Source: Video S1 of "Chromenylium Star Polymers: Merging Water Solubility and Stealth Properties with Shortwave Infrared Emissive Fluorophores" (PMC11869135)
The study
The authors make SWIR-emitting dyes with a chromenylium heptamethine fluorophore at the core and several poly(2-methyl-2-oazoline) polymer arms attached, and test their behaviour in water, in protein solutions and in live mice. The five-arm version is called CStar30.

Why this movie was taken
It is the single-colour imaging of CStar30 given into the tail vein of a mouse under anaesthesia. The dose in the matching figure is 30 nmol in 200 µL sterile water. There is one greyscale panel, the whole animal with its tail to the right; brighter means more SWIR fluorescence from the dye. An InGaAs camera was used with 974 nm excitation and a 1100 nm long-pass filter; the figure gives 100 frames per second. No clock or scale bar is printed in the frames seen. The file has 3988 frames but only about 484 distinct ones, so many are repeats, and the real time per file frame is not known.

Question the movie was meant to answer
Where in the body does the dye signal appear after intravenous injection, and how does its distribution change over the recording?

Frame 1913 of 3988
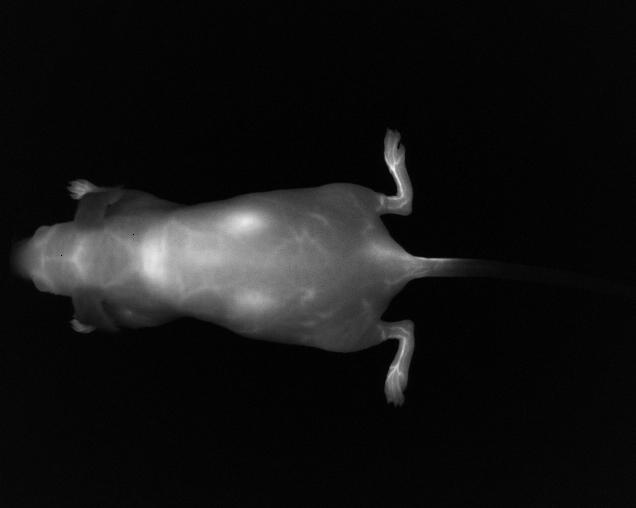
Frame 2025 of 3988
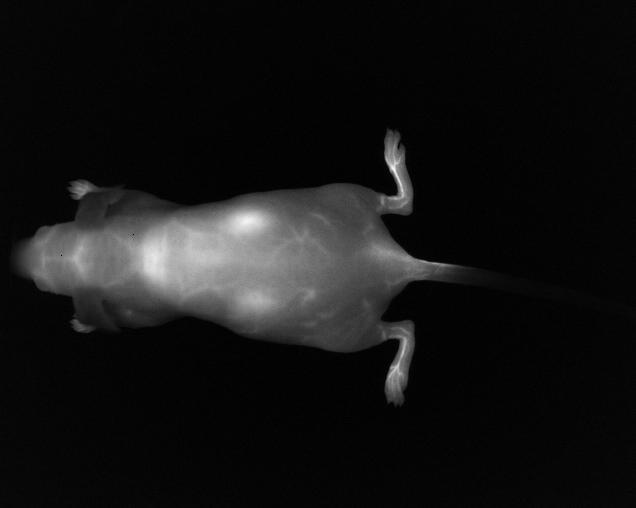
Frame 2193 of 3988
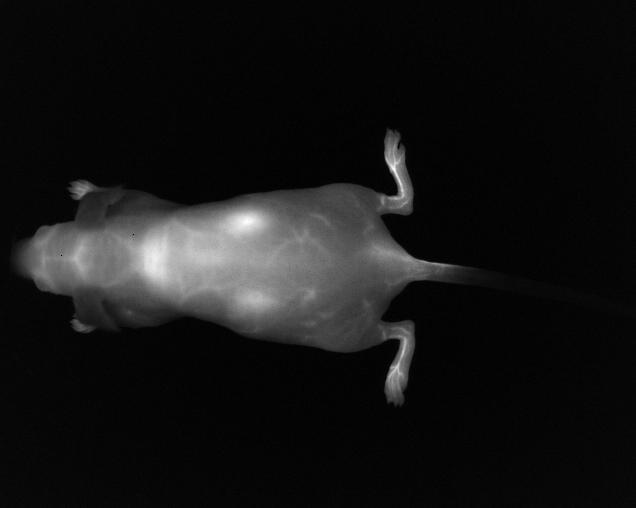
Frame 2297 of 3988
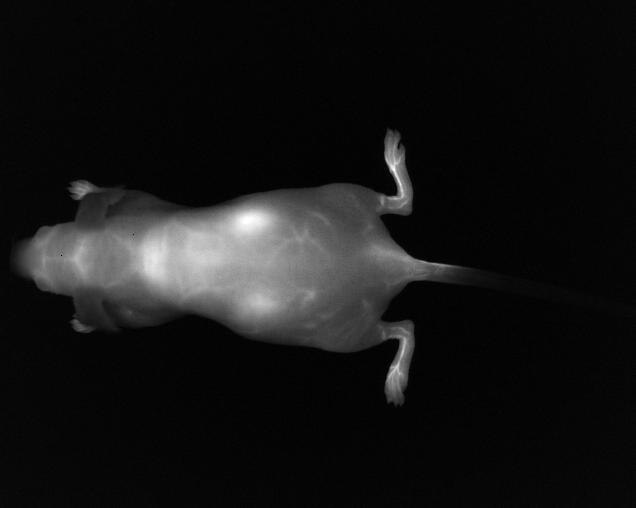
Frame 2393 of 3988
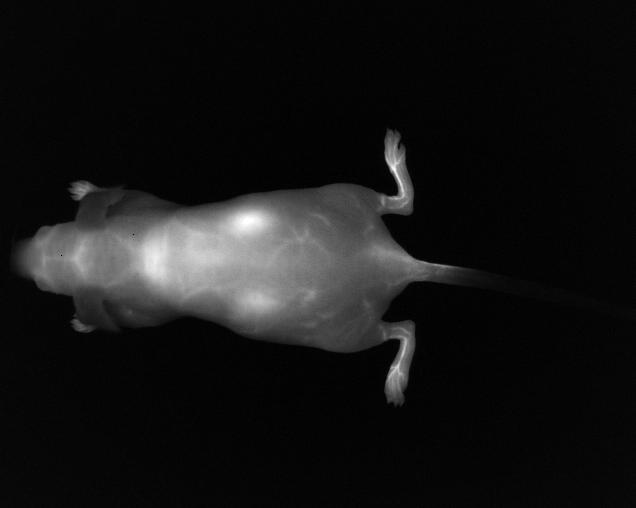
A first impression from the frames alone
Renal enrichment appears to stop abruptly near frame 2300, then tracks the body. The notes' between-breath comparisons put the left kidney 13% above nearby tissue near frame 550, 40% at 1913 and 44% at 2300, with no further rise to the end. The frames agree: the left kidney stands out more until about 2300, then only brightens with its surroundings. Irreversible uptake or accumulating filtered dye should keep raising the ratio. A plateau better fits completion of slow renal blood or interstitial filling, or filtration balanced by movement of dye to deeper, less visible tubules. The left kidney can be read because only the right one saturates.

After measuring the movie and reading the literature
Kidney brightening slows together with the trunk
In one mouse, about 20 seconds after injected dye reaches the body, the left kidney stops gaining quickly on most other tissue, but nearly the whole trunk slows too, the animal is being moved at that moment, and its kidneys look far brighter than its body by two minutes, so this is at most a short pause.

This is one kidney in one mouse, and the cause of its time course cannot be tested here: there is no arterial curve, no raw data and no animal left untouched.

What is seen is a slowing, not a clean stop. With breathing frames removed, body movement tracked and the handling period left out, the left kidney's gain slows against 8 of 11 reference tissues. The 3 exceptions are flank or lateral skin. Against hind-back the ratio goes from 1.60 at frame 1913 to 1.68 at 2300 and 1.71 at the end. The left kidney is unclipped and noise grows with brightness, so display compression is unlikely.

The claim of no further rise fails against most references: afterwards the ratio climbs slowly in 6 of 11, falls in 4 and is flat in 1. Kidney minus hind-back grows from 72 to 89 grey levels. Abruptness is undecided: of the 8 that slow, 4 prefer a corner, 3 a smooth curve and 1 neither. The corner also cannot be dated, because fitted dates fall where the tail is moved, the trunk shifts 2-2.5 pixels, and foot and trunk brightness step in opposite directions. Handling could have sharpened it.

Nor is slowing special to kidney. After the gap, 196 of 200 trunk tiles brighten at 0.6 or less of their earlier rate; the kidney, at 0.31, lies within their spread.

The timing makes this ordinary. At the stated 100 frames per second, frame 2300 is about 23 s and the movie about 40 s. Mouse PET with a filtered tracer describes rapid distribution reaching balance within 60 s, with kidney peak at 3.8 min. Near-complete filling of blood and tissue spaces at this stage, the reader's first suggestion, is plausible but inferred.

The plateau cannot be used as evidence against uptake. In the same mouse, the 2-minute linear still shows kidneys far brighter than the body, by eye above the 1.9-fold extrapolated from the movie. I could not digitise it, and the animal was repositioned. A lasting balance between filtration and loss to deep tubules, the reader's second suggestion, is therefore unlikely.

Some measurements cut across this. Local fitted contrast falls after 2350 and right-kidney fitted amplitude keeps rising, though clipping makes the latter weak. Late uptake estimates range from zero to clearly positive depending on the blood surrogate. Neither other movie can test repetition. The source reports kidney accumulation but, in the parts I read, no such ratio. Interest is low.

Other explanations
1. Handling or posture creates the corner (20%). For: shift and foot/trunk step at 1992-2388; fitted knees fall in that window. Against: slow-down survives leaving it out in 8 of 11. It may still sharpen the corner; untestable here.
2. Changing reference tissue alone flattens the ratio (12%). For: result depends on reference. Against: kidney minus hind-back also slows.
3. Filtration balanced by dye moving to deeper tubules (8%). For: depth cannot be resolved. Against: kidneys look far stronger by 2 min in the same mouse, so no lasting balance.
4. Display compression (2%). For: right kidney clips. Against: left max 236; noise scales with signal.
5. Dye input from the tail ending (3% as sole cause). For: tail base declines from about frame 620 and foot slows by about 1000. Against: both precede the slow-down by over 1000 frames; probably part of explanation 1's general slowing.

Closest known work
Nearest: PMC10083276 (passages opened). 68Ga-EDTA PET in isoflurane mice: the tracer 'achieved dynamic balance during rapid distribution within the initial 60 s' while filtered continuously; kidney peak 3.81+-0.96 min. Same: early perfusion step before the peak. Differs: PET, 10-s frames, small tracer, no scatter. Left as new: only a finer-timed optical view of one kidney with a stealth polymer dye, not a new phenomenon.
PMC9002049 (passages opened): human 68Ga-DOTA PET; short bolus frames separate blood volume from flow. Human, not optical.
PMC11869135, source (opened): later kidney dominance in the same mouse, no first-40-s ratio.
PMC5684357 (not opened, search summary only): renally eliminated polymethine dye DY-654.

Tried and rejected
Gaussian fits: left amplitude 53 (1900), 66 (2350), 71 (3850), with amplitude over local base FALLING 0.55 to 0.48 after 2350; right amplitude from unclipped pixels rises 109 to 144, against a shared plateau, but 19% of its box is masked by the end. Right rim over hind-back is about flat after 2350, but reaches 254. Patlak-like late slopes disagree (0.11+-0.03 hind-back, 0.22+-0.02 mid, 0.28+-0.02 foot, -0.06+-0.06 hindquarter per min), so no filtration rate is claimed. Earlier wording that the trunk 'halves across the handling interval' had chest as an exception and is replaced by tile counts. All 570 decoded frames differ; the 484-distinct figure was not tested. Searches gave no closer optical first-minute kidney study.

